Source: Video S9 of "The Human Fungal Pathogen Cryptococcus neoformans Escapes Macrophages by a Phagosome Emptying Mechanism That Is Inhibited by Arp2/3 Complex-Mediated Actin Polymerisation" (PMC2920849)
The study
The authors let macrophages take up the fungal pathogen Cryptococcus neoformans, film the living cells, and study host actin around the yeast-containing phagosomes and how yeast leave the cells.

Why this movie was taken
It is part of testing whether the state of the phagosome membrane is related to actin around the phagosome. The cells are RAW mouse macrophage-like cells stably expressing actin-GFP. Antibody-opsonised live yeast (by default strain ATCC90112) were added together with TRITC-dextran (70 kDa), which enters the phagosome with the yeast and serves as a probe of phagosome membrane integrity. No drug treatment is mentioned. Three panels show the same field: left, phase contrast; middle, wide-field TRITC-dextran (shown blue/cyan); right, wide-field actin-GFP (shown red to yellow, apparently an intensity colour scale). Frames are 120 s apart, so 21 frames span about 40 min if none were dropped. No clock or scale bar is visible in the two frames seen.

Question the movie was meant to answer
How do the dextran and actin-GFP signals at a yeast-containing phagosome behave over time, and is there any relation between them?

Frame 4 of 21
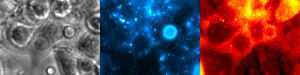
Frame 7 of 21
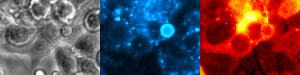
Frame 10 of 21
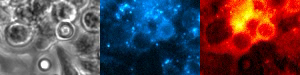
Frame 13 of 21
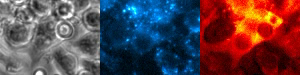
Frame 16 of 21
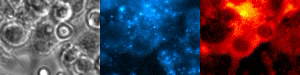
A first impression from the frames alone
Stepwise dextran loss coincides with a one-frame actin flash over the whole phagosome, without expulsion. Seen: dextran is bright and sharply bounded through frame 8. At frame 9 it is dimmer but still confined, and actin-GFP covers the same enlarged outline. At frame 10 dextran is faint and actin is a ring; by frames 11-12 both are gone and the yeast stays in place. Dextran retention is established as a sign of a sealed compartment. Inference: permeabilisation or opening is tightly coupled to a short actin assembly. At frame 9 strong actin coexists with substantial remaining dextran, so complete emptying is not needed to trigger the flash, although a partial leak may be. One event at two-minute sampling leaves the order open.

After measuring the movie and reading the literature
Actin flash overlaps with remaining phagosome dextran
In the one event filmed, host actin flashed over a yeast-holding compartment in a macrophage while a substantial part of its trapped dye was still inside and its outline had widened by about a quarter, and the dye was gone four minutes later although the yeast stayed in the cell.

Everything below rests on one phagosome in one movie. The order of leak and actin, the cause, and the true volume could not be tested here.

Macrophages hold Cryptococcus in phagosomes that can become leaky, and host actin sometimes flashes around them. In Video S9 one phagosome keeps its dextran for eight frames and then loses it while actin flashes. I asked whether the loss is graded, whether actin overlaps remaining dextran, and whether focus or dye crosstalk could fake it.

The event is real. Core dextran is flat through frame 8, falls at 9 and 10, and reaches surrounding levels by 11. Actin over the phagosome jumps at frame 9 and leaves a weak ring at 10. The yeast stays inside.

Brightness alone misleads, because the dextran disc also grows: half-radius 7.6 to 9.6 px. A 1.25x enlarged copy of the earlier image, carrying 0.86 of its total, fits frame 9 closely; blur alone fits badly. Tight apertures give 0.84-0.89; a non-linear display or assumed crosstalk lowers this to about 0.6, and both together to 0.3. So a substantial part, probably most, was still confined at the flash. Crosstalk is probably small: its floor is about 0.04 and four of five isolated actin gains barely move the dextran channel, but one patch rose with actin. Other objects stay sharp, ruling out a field-wide focus jump; a vertical move of this yeast alone is not excluded.

Swelling is a reasonable inference, not a proven one. The yeast outline stays the same while the actin-free space stays larger. S1 also widens, but only after its flash (14.5 px just after, 15.3-16.2 px later), and S2 is inconclusive. When yeast is expelled in S8, all dextran goes within one frame, unlike the graded loss here.

The paper publishes this very event as Figure 5D and concludes that dextran loss is immediately followed by a flash. The coupling is therefore not new. Its 50:35 panel shows flash and residual dextran together, whereas the text says flashes occur only on dextran-negative phagosomes, with none of 1883 scored double positive. That count speaks against overlap being common; a brief or dim stage could be missed, but this is untested. The text does not mention overlap or enlargement, and my limited searches found no match.

The first reader's description and caution on order hold. In this event complete emptying did not precede the flash. What triggers actin remains open. Imaging every few seconds with two dextran sizes, a damage reporter and z-stacks would decide it.

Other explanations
(1) Focus or vertical move of this yeast. For: its phase look changes abruptly at frame 9 and its image shifts 3-4 px. Against: other objects stay equally sharp; blur alone fits badly; dextran never returns; background-subtracted actin more than doubles. Not excluded: about 0.3 that it explains most of the size change, about 0.03 that it explains flash and loss. (2) GFP crosstalk as the residual dextran. For: the frame 9 outlines match in both channels; at one patch dextran rose with GFP (+28 for +157), and some regressions gave up to 0.29. Against: floor slope about 0.04; four of five isolated gains show almost none. About 0.05 as the main cause. (3) Transient opening to the outside instead of leakage to the cytosol. For: no cytosolic dextran rise was measured. Against: the S8 opening empties within one frame. About 0.15. (4) Swelling by vesicle fusion, with actin unrelated to a leak: about 0.1. (5) Chance coincidence: one whole-phagosome flash in 21 frames, so about 1 in 20 from this movie alone. (6) Bleaching: excluded, frames 1-8 flat and puncta stable.

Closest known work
Nearest: PMC2920849 (source, opened): same event and same coupling of dextran loss and flash; it reads loss first and flash second, and reports no double-positive phagosome. Left as new: flash with dextran still confined, and the larger outline, in one event. PMC7713255 (opened, passages): Candida phagosomes expand by calcium-triggered lysosome fusion that preserves integrity; no brief actin flash with dextran loss in the passages read. PMC11377567 (opened, passages): lysosome damage leads to Arp2-dependent actin remodelling; same theme, different organelle and timing. Not opened, abstract openings only: PMC6021110, PMC1988836, PMC6023832.

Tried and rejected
Whole-field crosstalk regressions gave slopes of 0.05-0.29 but mix in cell thickness and shared structures; the floor of about 0.04 was preferred. Local slopes were mixed (-0.13 to 0.17). Fine structure correlates between the channels (0.35-0.62), so dextran-to-GFP crosstalk or shared vesicles are possible; since dextran falls as actin rises, this cannot make the flash. A first blur test returned NaN and was redone. Automatic S2 void outlines disagree after frame 27 (32-33 px; 24-31 px). S7 tracking lost its target. The faint actin rim on the dextran-positive phagosome in frames 1-8 was not pursued: it may be cytoplasm or dye crosstalk.

